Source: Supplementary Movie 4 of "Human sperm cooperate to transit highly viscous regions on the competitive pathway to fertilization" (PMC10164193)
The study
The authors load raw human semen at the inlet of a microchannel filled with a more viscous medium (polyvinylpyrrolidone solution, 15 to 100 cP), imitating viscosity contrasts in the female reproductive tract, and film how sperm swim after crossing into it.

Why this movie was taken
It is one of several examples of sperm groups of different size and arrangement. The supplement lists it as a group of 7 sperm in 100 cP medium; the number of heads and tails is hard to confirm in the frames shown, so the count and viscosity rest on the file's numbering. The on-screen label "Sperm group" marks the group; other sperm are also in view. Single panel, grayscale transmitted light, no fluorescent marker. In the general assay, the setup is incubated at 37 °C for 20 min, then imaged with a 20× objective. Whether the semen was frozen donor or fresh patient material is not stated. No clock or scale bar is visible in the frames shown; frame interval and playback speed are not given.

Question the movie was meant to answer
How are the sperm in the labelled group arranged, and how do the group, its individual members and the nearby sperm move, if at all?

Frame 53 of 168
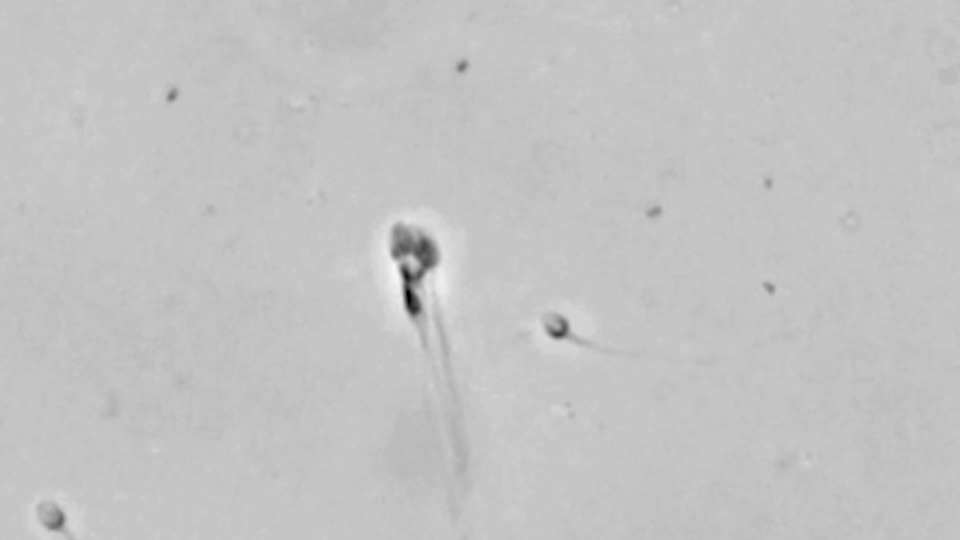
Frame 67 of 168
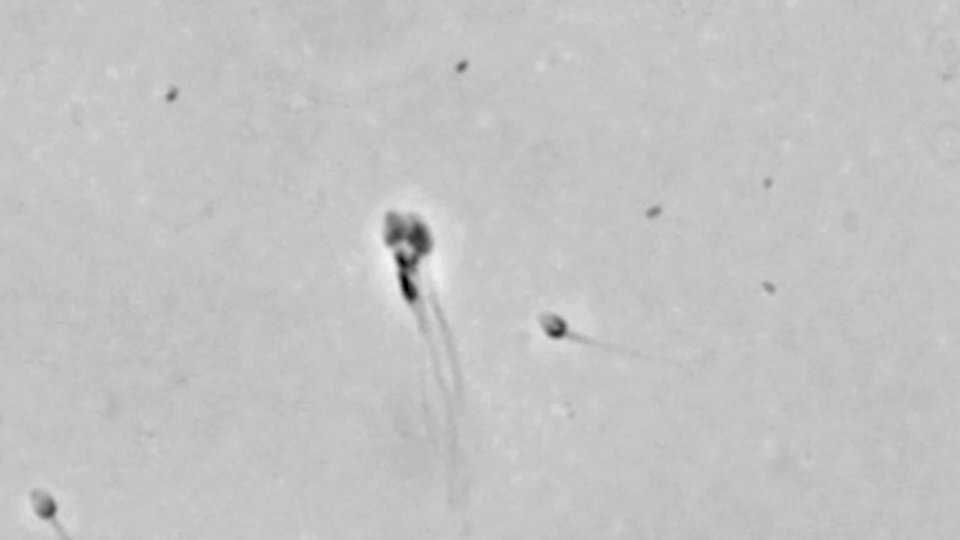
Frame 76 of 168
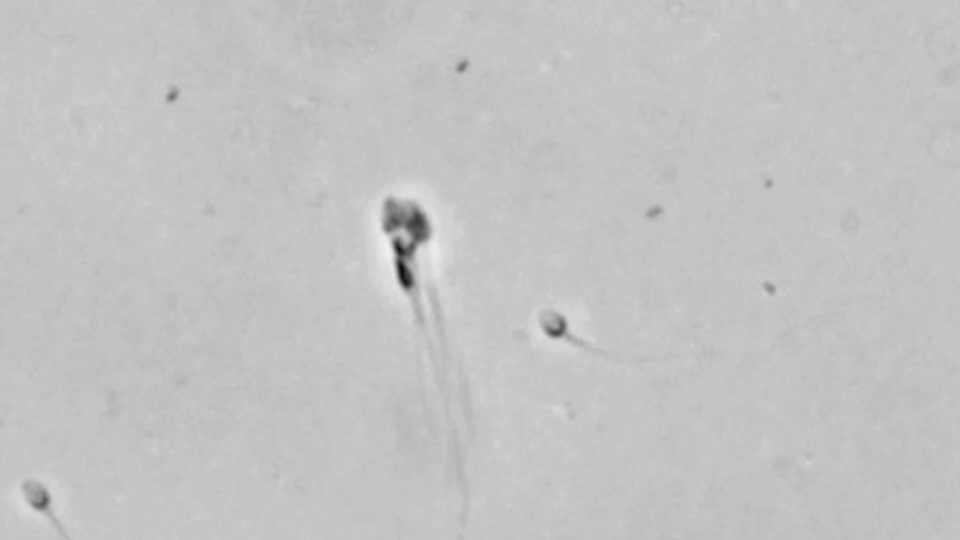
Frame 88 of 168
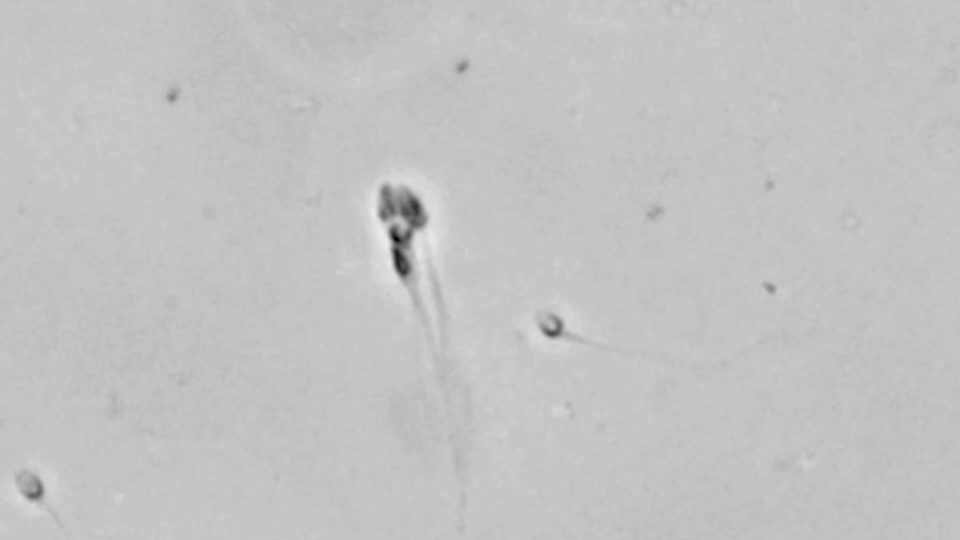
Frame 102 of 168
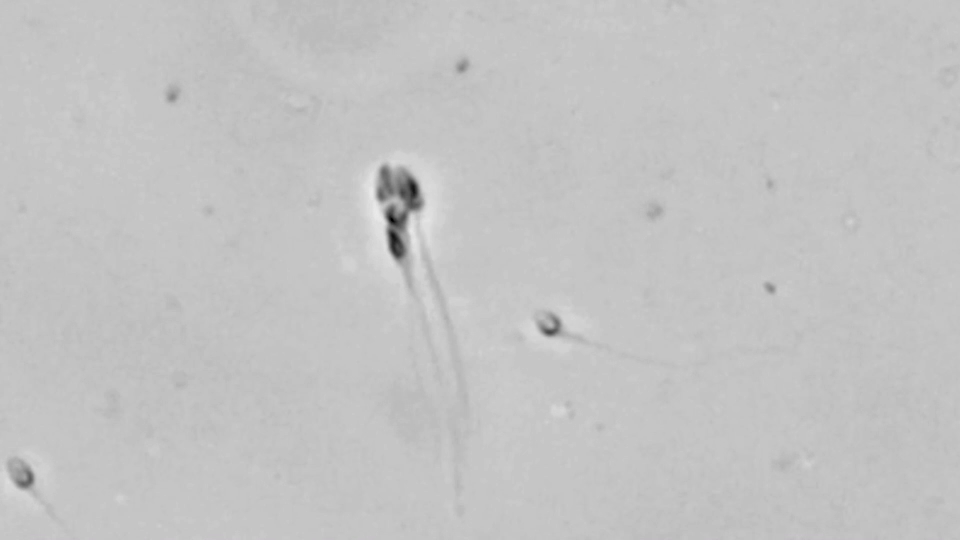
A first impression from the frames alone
One visibly beating flagellum seems too little to explain the group's speed. Seen: only the flagellum beside the cap swings widely, about once per eight frames. The trailing strands stay nearly still relative to the heads. Even so, the whole load of several heads and at least three tails keeps pace with, and then modestly outruns, a distant free sperm that drives one head. Established: at low Reynolds number speed reflects the balance of thrust and drag, and passive tails add drag. Inference: if the trailing tails were truly passive, the group would be expected to be slower than one comparable healthy cell. They may therefore beat out of the plane of view or with very small, fast waves, the active flagellum may be unusually strong, or the distant sperm may simply be a poor swimmer.

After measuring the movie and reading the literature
Sperm raft's "single" beating tail is probably several
In one filmed raft of about seven human sperm, only one tail strand beats widely, yet the raft slightly outruns a nearby free sperm; that strand is dark enough to be several tails bundled together, so no missing power is shown.

The question is whether this raft of human sperm moves faster than its visible beating can explain. It concerns one group and two free cells; no second large group was available, and individual tails cannot be resolved, so the cause stays inferred.

The motion is real. Specks do not drift, and the group advances 1.44 px per frame against 1.09 for the lower-left free sperm. It leads in 5 of 5 separate time windows, but narrowly: the ratio runs from 1.04 to 1.32 over sliding windows. Only 45 different images exist after a frozen start, so the reader's eight-frame beat is about three real images.

The strands do differ. The one beside the cap of heads swings 6 to 13 px with a wave running outward. The left one moves about 3 px without a consistent rhythm. The middle one moves 4 to 5.6 px, mostly at the same frequency, and the head cluster rocks at that frequency too. Towed passive tails would look like this, but weak beating is not excluded. The trailing strands are steady in non-rotating coordinates, not strictly relative to the heads.

The weak step is 'one flagellum'. Compared at equal distance from the head, the beating strand was darker than the middle strand in 89 of 89 measurements, than the left in 86 of 87, and than a free sperm's tail in 84 of 85, by about two- to fivefold. Its width was greater in only about three quarters, and counting strands did not resolve it, so focus could contribute. The paper's Fig. 1b shows the same merging: at least four heads in a chain with one visible tail strand. A crude drag balance says one ordinary tail would move the group at a fifth to two fifths of single speed. That supports the reader's logic, and points to several tails.

The yardstick is also weak: the two free sperm differ sevenfold, and the paper plots wide scatter at this viscosity.

The paper already says that the left trailing sperm here twitches weakly and is carried along. The nearest outside result is a three-cell bull bundle with one passive cell. In other movies no still strand was shown: two show sweeping tails, two are too faint, one was not measured, and one free sperm in Movie 7 was faster than its group.

I conclude that this raft divides work unevenly, probably a tail bundle pulling weak passengers, with no demonstrated shortfall in thrust.

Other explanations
(1) One unusually strong flagellum tows a passive load, about 7%. For: one dominant wave, width not always larger. Against: darkness in 84/85 measurements above a free tail, Fig. 1b merging, drag estimate.
(2) Trailing tails add unseen out-of-plane or fast beating, about 12%. For: 45 images, beat near the sampling limit; middle strand moves 4-5.6 px at the same frequency; one left-strand correlation p 0.008. Against: cap rocking at that frequency explains these too; paper calls the left trailing sperm weak.
(3) Only a slow reference cell, about 5% as sole cause, though it contributes: two free cells differ about 7-fold.
(4) Drift or repeats, about 1%: excluded by specks and gap test.
Beat aliasing: folding is disfavoured since it would make the wave run tip-to-base; whole extra cycles per image are not excluded.

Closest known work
Nearest: PMC9591104 (opened): a three-cell bull bundle in which two cells synchronise and 'the third cell is passive'; pairs faster than singles in 0.2-0.6% methylcellulose. Same: synchronised drivers plus passenger, faster bundles in viscous medium. Left as new: only a measured human example of about seven cells, N = 1, with strand motion and darkness.
PMC10164193 (opened; source): same movie and weak passenger; no tail measurement.
PMC4123693 (opened): Peromyscus average velocity peaks at 6-7 cells through straighter paths, not speed; no passengers in the passages read.
PMC13031697 (opened): flagellar synchronisation in bull bundles; no large human group in the passages read.
Abstracts only: PMC5466690, PMC9535079, PMC6197292 (viscoelastic clustering), PMC10004597 (flagellum-driven cargo).

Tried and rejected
Early tracks from wrong coordinates discarded. Drift and frame repeats rejected as the source of the speed lead. Strand counting by double minima did not resolve the bundle. Movie 6 track 's2' jumped to s1's path; ignored. 'Left 110' trace switched to the middle strand; not used. Absolute speed not given: frame interval and scale unknown.

